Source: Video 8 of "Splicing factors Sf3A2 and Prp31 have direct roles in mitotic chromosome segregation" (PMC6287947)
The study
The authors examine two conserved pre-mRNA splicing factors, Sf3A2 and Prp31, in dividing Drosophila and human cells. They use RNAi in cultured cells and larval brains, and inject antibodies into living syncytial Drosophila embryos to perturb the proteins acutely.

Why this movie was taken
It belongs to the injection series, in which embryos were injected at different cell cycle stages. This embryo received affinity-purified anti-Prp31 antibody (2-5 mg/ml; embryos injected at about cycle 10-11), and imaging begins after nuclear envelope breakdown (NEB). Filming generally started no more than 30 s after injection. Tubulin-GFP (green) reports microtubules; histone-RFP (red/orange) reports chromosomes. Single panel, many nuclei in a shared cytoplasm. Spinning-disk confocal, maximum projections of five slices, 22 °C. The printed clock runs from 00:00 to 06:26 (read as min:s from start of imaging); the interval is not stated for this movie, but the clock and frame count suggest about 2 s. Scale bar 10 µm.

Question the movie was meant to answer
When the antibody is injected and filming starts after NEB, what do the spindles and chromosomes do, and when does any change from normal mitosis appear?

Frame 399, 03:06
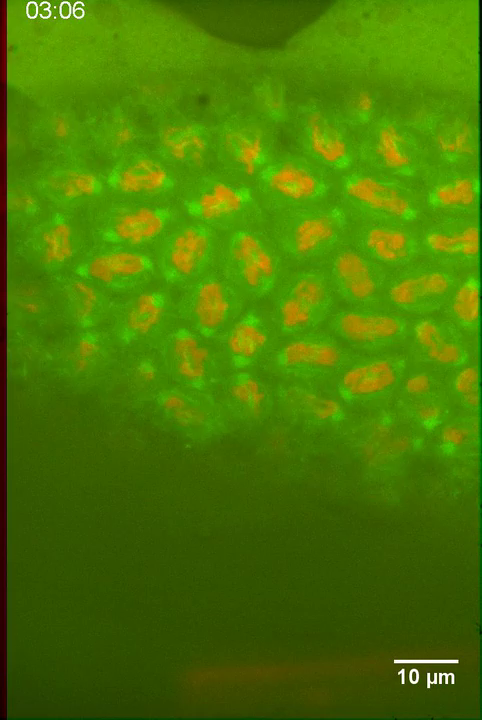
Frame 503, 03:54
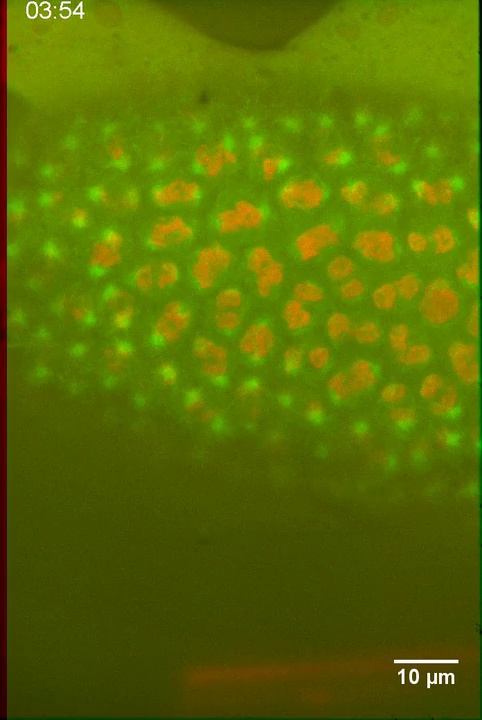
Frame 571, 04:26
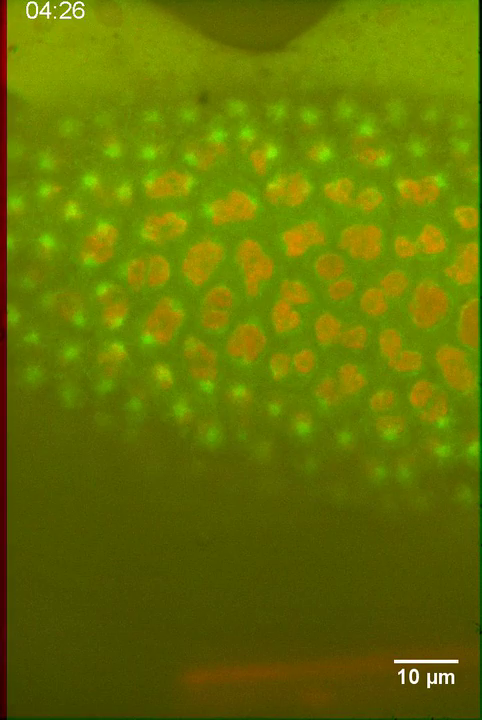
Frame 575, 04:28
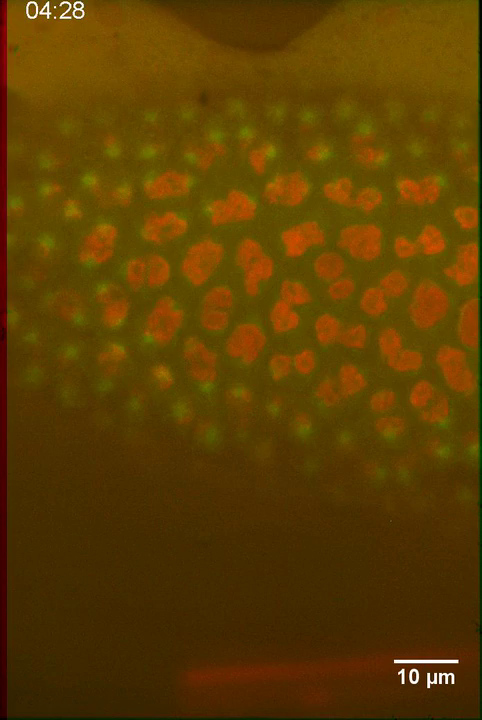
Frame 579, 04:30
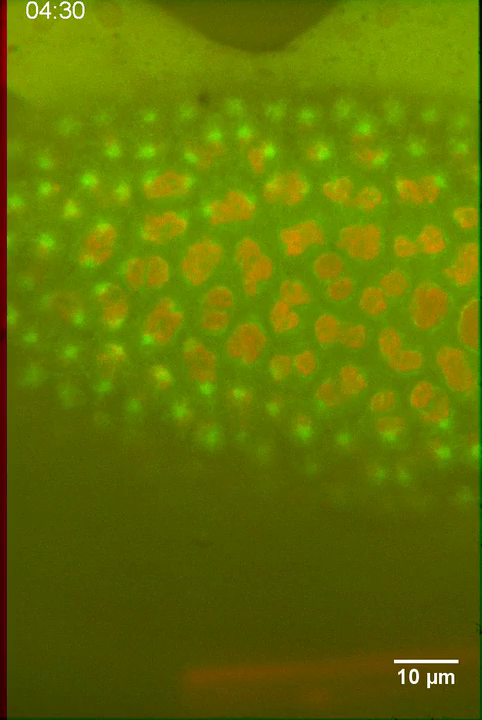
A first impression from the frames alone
An axial microtubule bundle may leave a hole through a re-formed nucleus. Seen: one elongated chromatin mass encloses a bright axial tubulin bundle around 02:56-03:18. What appears to be the same nucleus later has an elongated chromatin-poor gap at about 05:08-05:20, which becomes a distinct hole or open C from about 05:42. The gap looks about as tubulin-rich as cytoplasm. Inference: chromatin may have formed a sleeve around the bundle, so the envelope rebuilt around a cytoplasmic channel and made a toroidal nucleus. A nucleolus or nuclear invagination could also exclude histone.

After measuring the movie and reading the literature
Spindle remnant may leave hole in one nucleus
In a fly embryo whose chromosomes fail to separate, 1 of 7 undivided chromosome masses that closed around a leftover spindle bundle later had a small tubulin-filled gap at about the same place in the rebuilt nucleus, so a trapped bundle may sometimes leave a hole but usually does not.

Not shown: an envelope lining, the depth of the hole, or that the bundle causes it. These need a lamin marker, z-stacks and a manipulation of the bundle, none available. The frequency test came out against a rule: of 31 tracked masses, 7 enclosed a clear bundle and 1 of these 7 later had a clear tubulin-filled closed gap, against 0 of 24 others (p=0.23); bundle strength did not predict the later histone gap (rho 0.11, p=0.57).

What is seen is one nucleus. After anti-Prp31 injection the chromosomes stay in one mass while the spindle comes apart, and many masses re-form as large or lobed nuclei. In nucleus B, two chromatin arms joined at both ends surround a bright axial tubulin bundle from about 02:52 to 03:26. The bundle fades, but the histone-poor pit stays: median depth 0.22-0.36 of the nuclear signal in four successive periods, its position within about 3 pixels, or 0.5 µm. For a while tubulin says nothing, because nucleus and cytoplasm are equally bright. Once nuclei exclude tubulin (frames 685-775), B's interior is 13% dimmer than cytoplasm while the gap is at cytoplasm level (median -0.2%, with scatter from -8.6 to +5.7% before the pit is lost). A nucleolus would not do that; another nucleus with a similar histone gap has no extra tubulin in it. B's hole opens near 06:00. Neighbour A, which also fits the first reader's wording, is weaker: its gap nearly closes and returns toward one edge.

The sleeve geometry is not supported: the bundle lies in the image plane and the hole is seen from above, so a flat ring or slot fits better. Incomplete merging of chromatin lobes remains a serious rival, because B looks three-lobed after bundle loss, and a focus jump at frame 475 falls between bundle and hole.

No other movie repeats the whole sequence (0 of 4). One Video 6 nucleus keeps a histone gap near its bundle site, but it has other pits too and tubulin exclusion has not begun there. None was seen in sampled frames of the control or Video 7.

The source paper prints this movie to 4 min and shows masses with internal tubulin, without describing holes. The nearest known result is TPX2 excess in human cells, where chromatin and lamin close round stable telophase microtubules and make doughnut nuclei (PMC7072206). What is left is a possible new setting, resting on one complete example: an undivided fly nucleus and a bundle that disappears.

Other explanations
1) Gap between chromatin lobes that merge incompletely, bundle incidental (about 35%). For: B looks three-lobed at 483-545 with the gap at the junction; 6 of 7 bundle masses lack the late gap; D has a small late gap without a strong bundle; the Video 6 nucleus has several pits. Against: B's pit is already at the bundle site before the lobes swell.
2) Later envelope invagination or groove made by perinuclear microtubules (about 7%). For: bright perinuclear rims at 617-760, B opens to one side. Against: histone pit present throughout the tubulin-neutral period.
3) Nucleolus or chromatin-poor nucleoplasm (about 1%). Against: the gap regains cytoplasm-level tubulin; label 16 is the contrast, pit 0.28 with tubulin no higher than its nucleus.
4) Noise, gain change or mistracking across the focus jump at 475 (about 2%). Against: late tubulin in B lies far outside the other 30 masses, position stable across the jump.
5) Overlap of nuclei in projection would brighten, not empty, the histone channel.

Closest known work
Nearest: PMC7072206 (opened, selected passages). TPX2 excess in human RPE-1 cells: abnormally stable telophase microtubules, chromatin and lamin B1 closing round them, doughnut nuclei with microtubules through the hole. Same: persisting mitotic microtubules hinder closure and leave a holed nucleus. Differs: segregated daughters, centrosomal asters, stable arrays, lamin proof. Left as new here: one undivided mass in a fly syncytial embryo, an axial bundle that does disassemble, and position followed live; no lamin proof.
PMC10822581 (opened): toroidal nucleus as a chromosomal-instability marker with a void holding cytosolic components, many human lines and budding yeast; counting tool, no bundle tracking.
PMC12697561 (opened, selected passages): microtubules deeply embedded alongside, and grooves in, fly germband nuclei; interphase, later stage; bears on rival 2.
PMC6286407, PMC7289584 (search abstracts only): envelope resealing and its coordination with segregation.

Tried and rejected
General rule that an enclosed bundle gives a holed nucleus: rejected, 1 of 7 vs 0 of 24 (p=0.23), rho 0.11 with the histone pit. Nucleus A as the clean case: rejected, its gap nearly closes and reappears off-axis. Nucleus D: gap in a thin arm, no strong early bundle. Nucleolus: rejected by tubulin content. Video 6 as a full repeat: rejected, several pits and no tubulin test; its mask shrank after frame 250, so later numbers are not used. A check returned no output and a check failed on a frame index; a check is the working version.

